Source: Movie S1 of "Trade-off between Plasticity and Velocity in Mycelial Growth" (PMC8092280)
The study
The authors culture filamentous fungi in transparent PDMS devices containing channels 1 µm wide and 50 or 100 µm long, narrower than the hyphae, and film them to ask how cell polarity and growth rate relate to cell shape under confinement.

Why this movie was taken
It is the basic recording for Aspergillus nidulans, otherwise untreated. Spores are inoculated at the device inlet and medium is pumped in continuously. Grey is transmitted light; green is GFP fused to the nuclear localization signal of the transcription factor StuA, marking nuclei. Each narrow straight line is a channel joining wider spaces. The first frame shows one channel and the last shows two, at different magnifications, so the file probably joins several clips; the printed clock may not run continuously between them. Caption: every 10 min, total 10 h. Scale bar 20 µm.

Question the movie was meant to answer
What do A. nidulans hyphae and their nuclei do when the hyphae meet channels narrower than themselves, and does growth change there?

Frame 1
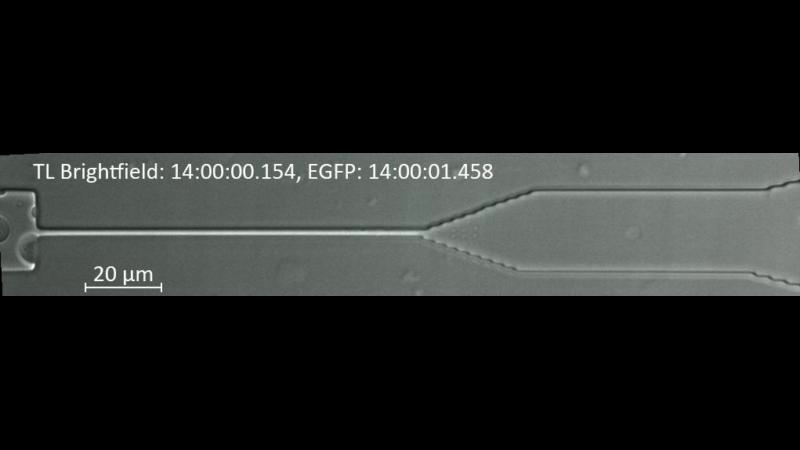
Aspergillus nidulans grows as hyphae, tubular cells that lengthen only at their tips. From other work, microtubules carry secretory vesicles toward the apex, where they collect at the Spitzenkörper and travel on actin to fuse with the membrane, adding wall and membrane while turgor pushes the softened tip outward. Hyphae are normally about 2–3 µm wide and multinucleate. Their nuclei follow the advancing tip, moved by microtubules and dynein, and the StuA-NLS GFP should light each one while its envelope keeps import going. The signal should therefore also disperse briefly at mitosis, when A. nidulans nuclear pores partly open.

The 1 µm channel asks whether a tip can narrow its growth zone below its natural width and still keep its polarity and speed, whether nuclei can deform enough to follow, and whether the tip regains its normal shape on leaving. Slow tips might adapt more easily than fast ones, because vesicle supply must match a suddenly smaller surface.

At present the fungus has not reached this passage. The channel, about 100 µm long by the scale bar, and the wide space it opens into hold no recognisable hypha, and no GFP-marked nuclei appear. This gives an empty baseline, with any hyphae presumably still growing from the inlet outside the view.

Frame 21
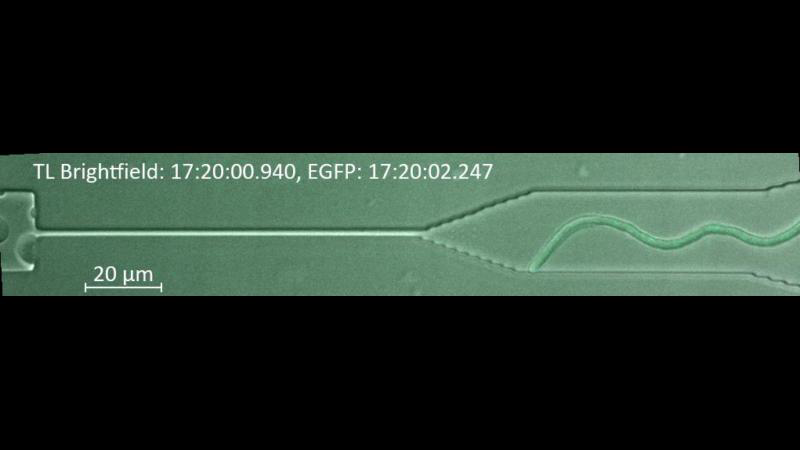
The hypha is still growing unconfined and appears to have just entered mitosis, probably its second in view. Its tip shows at 14:10 and grows toward the channel. Measured along the tube, extension rises from about 0.3 µm/min before 15:50 to nearly 0.6 by 17:00–17:20, so apical secretion is speeding up. The tip is now nearly 30 µm short of the mouth, with its apex against the side wall. The tube behind has bowed away since 16:50, probably buckling as tip extension pushes on the wall, so tip displacement alone understates growth.

At 14:50 StuA-NLS GFP fills the visible tip evenly, then returns to discrete nuclei by 15:00, which fits a first mitosis. Nuclear spacing then widens from about 8 to 20 µm by 17:10, giving each nucleus more cytoplasm. Now all visible nuclei have lost their bright spots again, as expected if nuclear pores opened together. In A. nidulans, NLS reporters disperse in mitosis and nuclei in one cell divide together (PMC4492595). The 150 minutes between dispersals would then be one nuclear cycle. Brighter background suggests display rescaling, but that would not erase the nuclei; their reappearance, in greater number, would confirm mitosis.

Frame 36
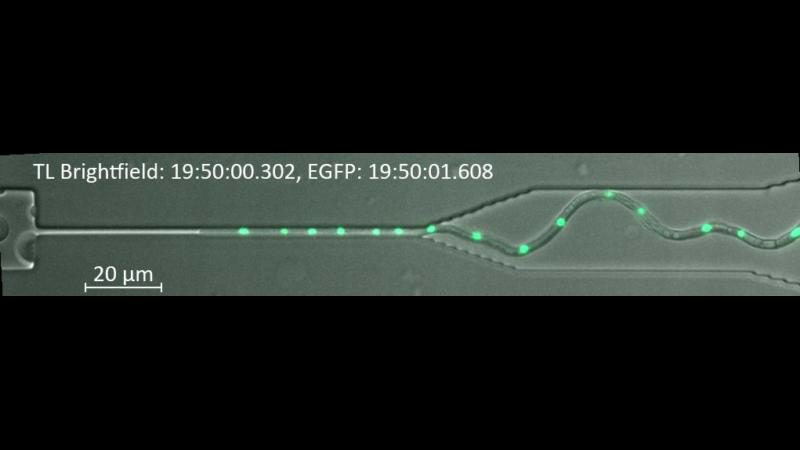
The hypha has narrowed its growth zone and kept polarised extension inside the 1 µm channel, and its nuclei have followed and apparently divided there. By 17:30 discrete StuA-NLS GFP spots had returned at roughly half their earlier spacing, supporting the mitosis proposed at 17:20. At 18:00 a septum appears across the older tube, 40 minutes later, and vacuoles then enlarge beside it. In other work on A. nidulans, septation signals come from spindle pole bodies (PMC5951981).

The tip reaches the mouth around 18:10–18:20 and now stands nearly 60 µm in. It grows at about 0.45–0.6 µm/min over its first half hour inside and 0.6–0.75 after 19:00, against roughly 0.55 on the approach. Confinement therefore causes at most a brief dip, and vesicle delivery probably still matches the smaller apex. The leading nucleus stays 10–14 µm behind the tip, consistent with active, probably microtubule-based positioning.

Between 19:30 and 19:40 visible nuclei rise from eight to fifteen. The seven on the tip side of the septum become fourteen, in the channel and the wide space alike, while the one visible behind the septum stays single. That suggests a near-synchronous mitosis confined to the tip compartment, although GFP dispersal was not caught.

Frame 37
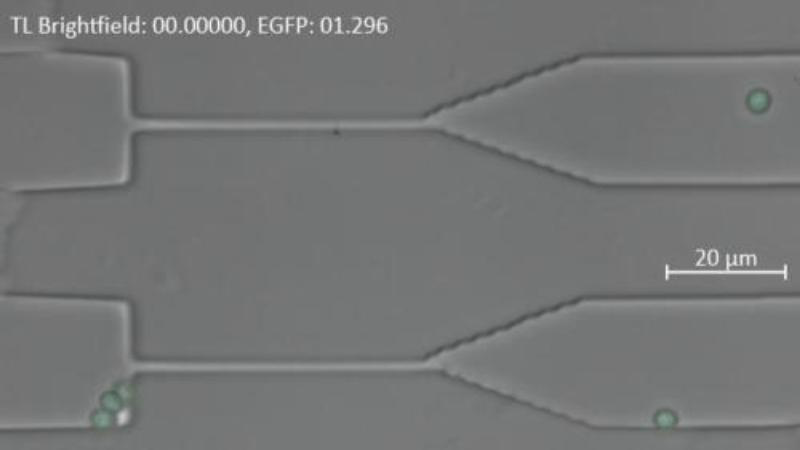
A new clip begins here with the clock restarted, so the fungus has not reverted: these are other individuals at the start of life, still conidia that have not chosen a growth axis. The first hypha was last seen still inside its channel, so whether its tip recovers normal width on leaving stays open.

Single conidia rest in the wide space on the tapered side of each channel, and a cluster of about three sits in a corner on the other side of the lower one. They are round, about 4 µm across and without germ tubes, far too wide for the 1 µm channels, so only a growing tip could pass. These channels are about 50 µm long, half the earlier length.

Weak GFP-channel signal fills each conidium without a distinct nucleus, perhaps from autofluorescence or poor StuA-NLS import. In A. nidulans, germinating conidia first swell isotropically, then polarise secretion to one site; swelling cannot be judged from one frame.

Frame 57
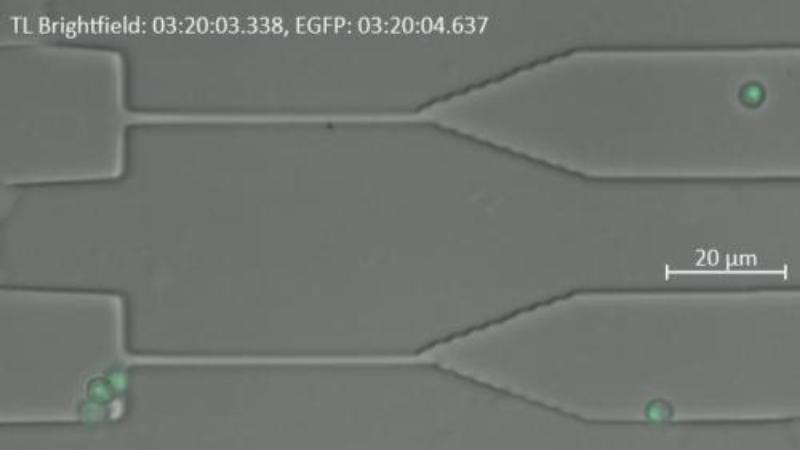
The conidia are waking without yet choosing a growth axis: over 3 h 20 min none puts out a germ tube. Some have begun to swell evenly. The single conidium by the lower wall widens by roughly 15%, and those in the cluster look slightly larger too, while the upper conidium stays about 4 µm across. Inside, the weak, diffuse signal gradually gathers into one brighter, off-centre spot, clearest in the single conidia from about 02:10 onward and in some of the cluster. The background also brightens late, but uniform display rescaling would not concentrate signal within a cell, so the spot is probably a single nucleus accumulating StuA-NLS GFP. This makes autofluorescence alone a less likely explanation for the earlier signal.

From other work, breaking dormancy involves water uptake, trehalose breakdown and renewed translation, which could supply new reporter and the energy for nuclear import. In A. nidulans, isotropic growth usually precedes polarisation by several hours, so the delay is expected. The conidia stay in place, probably adhering to the device, and both channels remain free of hyphae.

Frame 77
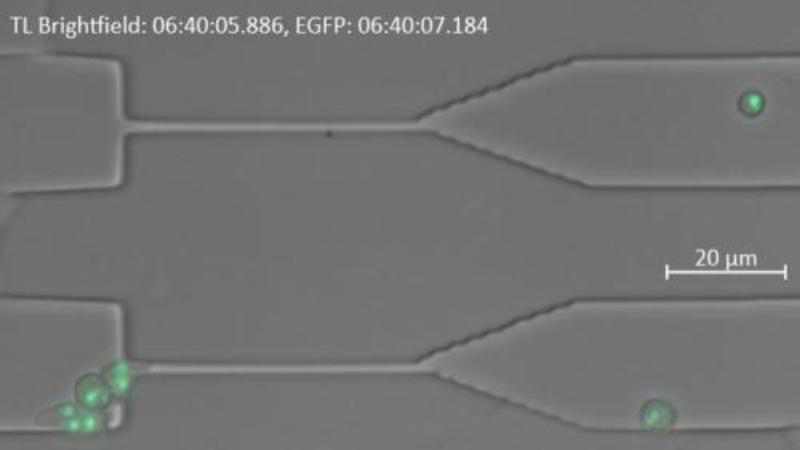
The conidia have moved from waking to growth, and two in the cluster have broken symmetry. Three conidia, including the lower single one, swell to about 6 µm as secretion adds wall all round. The lowest of the cluster polarises first, tapering into a tube along the wall away from the channel by about 05:50. By 06:10 the conidium beside the channel is pushing a germ tube into its mouth, and by 06:40 the tip is about 4–5 µm inside. The neighbours' opposite axes show that the channel does not dictate polarity. A newly polarised tip can therefore begin entering a 1 µm passage, although it is too early to judge its speed.

Nuclear division accompanies germination. StuA-NLS GFP turns diffuse in the conidium beside the channel around 05:00 and returns as discrete spots. The clearest case is the lowest germling, whose signal fills the cell at 06:30 and reappears as at least three nuclei at 06:40, strong evidence for mitosis. The lower single conidium shows about two spots at 06:10, turns diffuse at 06:20 and is regaining dim spots now, perhaps after another division. The upper conidium keeps one bright nucleus and barely swells, so it probably lags in dormancy exit.

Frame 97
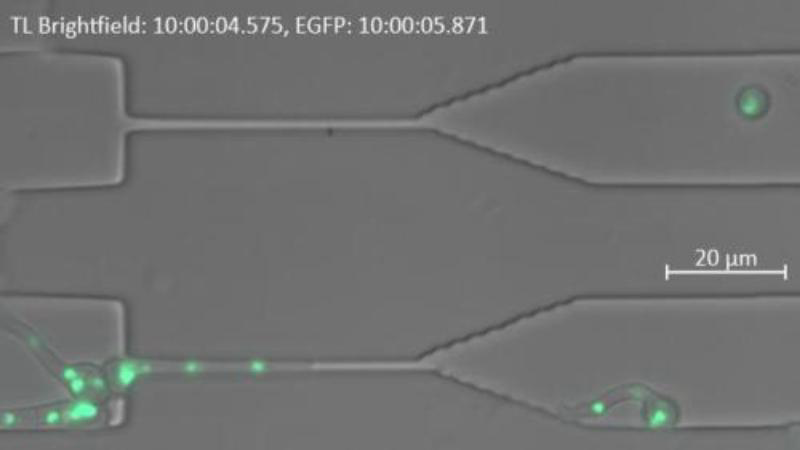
The fungus has gone from germination to sustained tip growth, even inside the 1 µm channel. The germ tube there advances from about 5 to 32 µm, speeding up from roughly 0.1 to 0.2 µm/min. It remains much slower than the mature hypha (0.6–0.7 µm/min), but germlings normally accelerate as the cytoplasm supplying vesicles to the tip grows. The lowest germling extends unconfined at only about 0.1 µm/min early in this interval, and the middle conidium, which polarises by about 07:50, grows similarly slowly. Germling age therefore probably limits speed more than confinement does.

Nuclei follow: StuA-NLS GFP marks one in the channel at 08:20 and two by 08:50. They blur around 09:30 without losing their places or increasing in number, so this looks like defocus rather than mitosis. The lowest germling does divide: its GFP fills the cell at 09:10 and returns by 09:20 as about five visible nuclei, some 160 minutes after its 06:30 dispersal. Neighbours keep discrete nuclei, so each germling keeps its own nuclear clock.

The lower single conidium sends out a tube by 07:30 that curves toward the taper, with nuclei entering later. The upper conidium finally swells to about 5.5 µm and its nuclear signal blurs. No tip leaves a channel, so recovery of width remains untested.

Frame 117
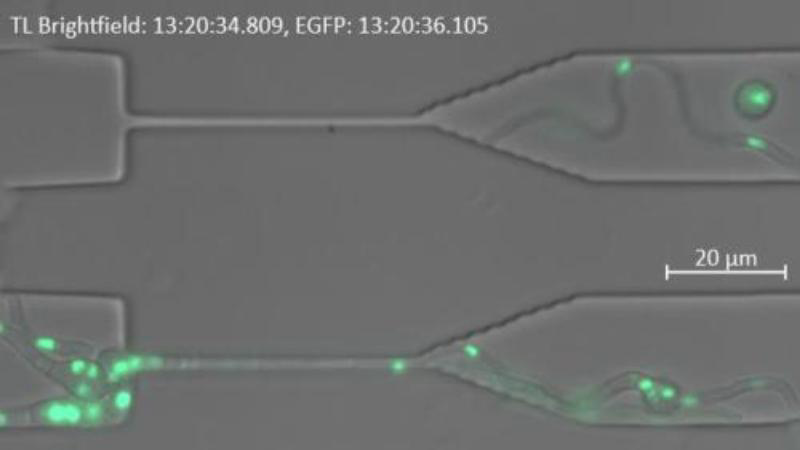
The germling carries its polarity through the whole 50 µm channel. Its tip advances at about 0.25 µm/min and emerges into the taper by 11:20–11:40, so a newly made apex can sustain confined growth without stalling. It continues along the lower wall as a visibly wider tube with nuclei moving outward, which supports width recovery. The lower single conidium's tube arrives from the other side along the upper edge of the taper. Its nuclei move inward, and one enters the channel by 13:00, so the passage now holds opposing hyphae.

Mitosis proceeds inside the channel. At 10:30 StuA-NLS GFP fills the confined germling while neighbours keep discrete nuclei, and at 10:40 its two deeper channel nuclei have become four. Later these blur in place, which suggests defocus, perhaps because the incoming hypha displaces the tube.

The lower single conidium has also grown a second tube from its opposite side. The upper conidium shows two nuclear spots by 12:10 and three or more by 13:10, still without a germ tube, so division apparently precedes polarisation. A hypha from outside passes it, meets the side wall and bows into an S as its tip keeps extending, then turns into the upper taper.

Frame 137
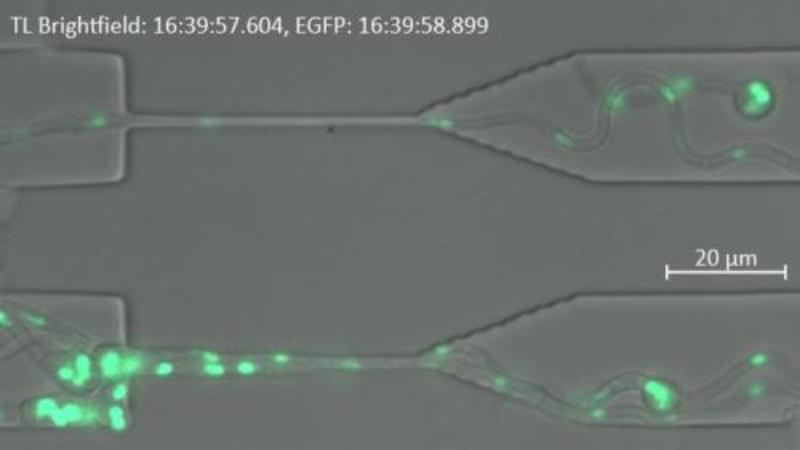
The hypha in the upper channel completes the test left open: its tip enters about 13:30, crosses 50 µm of confinement at a fairly steady 0.5 µm/min and emerges around 15:00. It soon extends across the space beyond as a tube roughly 2–3 µm wide, so the apex appears to regain its normal width. A leading nucleus keeps pace at about 0.5 µm/min.

The lower channel holds separate cytoplasms. From about 14:30 it widens from the cluster end, reaching about 25 µm inside by now, as bright nuclei push in. They probably belong to a second tube of the lowest germling, which climbs the end wall: at 14:10 GFP fills that germling, the tube and the channel mouth together. Fainter nuclei travel the opposite way at about 0.25 µm/min. At 15:40 their StuA-NLS GFP fills the narrow passage while the bright nuclei stay sharp, and more small nuclei appear at 15:50. This is strong evidence for mitosis within the channel, in one hypha but not the one beside it. Turgor probably pries apart the elastic PDMS walls.

The upper conidium germinates by about 14:10. A nucleus squeezes into its tube near 15:00, and GFP fills body and tube at 15:50, followed by several nuclear spots, again fitting mitosis.

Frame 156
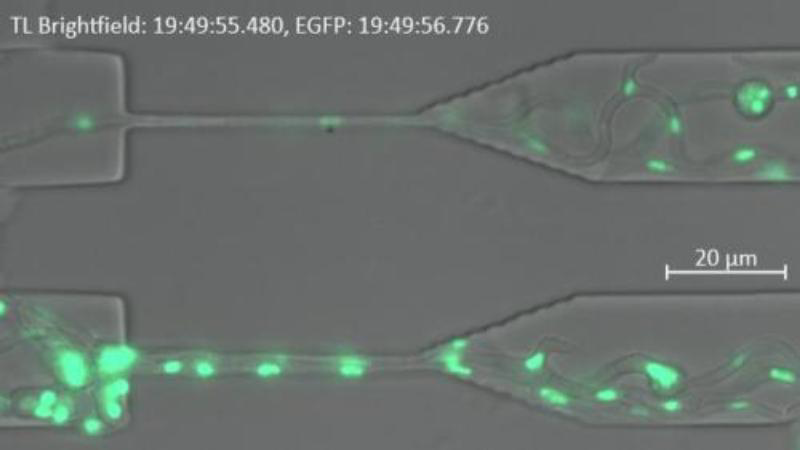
The mycelium has moved from exploring single passages to branching and filling them with more than one hypha. A second tip enters the upper channel around 18:40–18:50, although the first hypha already lies there, and reaches about 33 µm by 19:50 at roughly 0.4 µm/min. Its bright nucleus follows, moving about 11 µm inward between 19:20 and 19:50. Occupancy therefore does not block a new apex. This hypha's origin is unclear; several tubes, perhaps including the late conidium's, cross in the taper.

The S-shaped hypha forms a lateral branch at the top of its bend by 18:30. The branch meets the side wall and follows it, and a nucleus sits at its base by 19:50, so the older tube has set up a second polarised growth site. No branch is visible within either channel, perhaps because side walls leave no room.

In the lower channel, three bright nuclei become about six close neighbours between 17:10 and 17:20, fitting mitosis in the widened stretch, though GFP dispersal was not caught. That stretch now extends to nearly 40 µm, and bright nuclei occupy the taper, where a short hooked tube appears.

The upper conidium puts out a second tube, opposite the first, by about 18:10, and a nucleus lies in it by 19:50.

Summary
*Aspergillus nidulans* grows by secreting wall and membrane at a turgor-driven apex, while nuclei follow through shared cytoplasm, in other work moved by microtubules and dynein. In the first clip, a hypha appears at 14:10, reaches a 100 µm channel near 18:10–18:20 and is almost 60 µm inside by 19:50, with nuclei following in single file. StuA-NLS GFP disperses at 14:50 and 17:20, and nuclei double again at 19:30–19:40, giving a nuclear cycle of roughly 2.3–2.5 h. A septum forms behind the tip at 18:00.

The second clip starts with dormant conidia. Their signal gathers into nuclear spots from about 02:10, and conidia swell and begin to germinate from about 05:50. One germ tube enters a 50 µm channel directly and emerges by 11:20–11:40, while a neighbour's hypha enters the same channel from the far side. A separate hypha crosses the upper channel between 13:30 and 15:00, and a second tip follows from about 18:40–18:50. By 19:50 a lateral branch has formed outside the channels, the lower channel has widened, and the late upper conidium, germinating at about 14:10, has two tubes.

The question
The movie answers much of it. Hyphae enter 1 µm channels, keep polarity, carry nuclei through and emerge. The tube leaving the upper channel is 2–3 µm wide, so the apex appears to recover normal width. Nuclei also divide inside: GFP disperses within the channel at 10:30 and 15:40 and returns as more nuclei.

Growth shows no sustained slowdown. The mature hypha lengthens at about 0.55 µm/min on its approach, once buckling is allowed for, then 0.45–0.6 just inside and 0.6–0.75 later. The upper hypha crosses at about 0.5, and the germling speeds up from 0.1 to 0.25 µm/min. These few tips differ in age, so a modest effect cannot be excluded. Nuclei look only slightly narrower inside, near the resolution limit, and no faster species is compared.

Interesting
First, confinement blocks neither mitosis nor its coordination, and cytoplasmic boundaries matter more. In the first clip the seven visible nuclei ahead of the septum become fourteen, while the one visible behind it stays single; in the lower channel one hypha's nuclei disperse GFP at 15:40 while those beside it stay sharp. Septal pores closing at mitosis, known from other work (PMC8999480), could contribute behind a septum. I am fairly confident of the mitoses, less of the septal effect, which rests on one nucleus at the edge of view. A septal-pore marker and histone marker imaged every minute would test it.

Second, channels accept more than one hypha. The lower channel widens to nearly 40 µm from the cluster end, probably because a second tube pries the elastic PDMS apart, and a second tip enters the occupied upper channel. Membrane dye with confocal sections, stiffer walls and osmotic reduction of turgor would test this.

Third, the upper conidium shows two nuclear spots by 12:10 and three or more by 13:10, but no germ tube until about 14:10, so nuclear division may not suffice to trigger polarity. This is tentative from one cell. Tracking many conidia with nuclear and polarity markers, with and without a mitotic block, would test it.

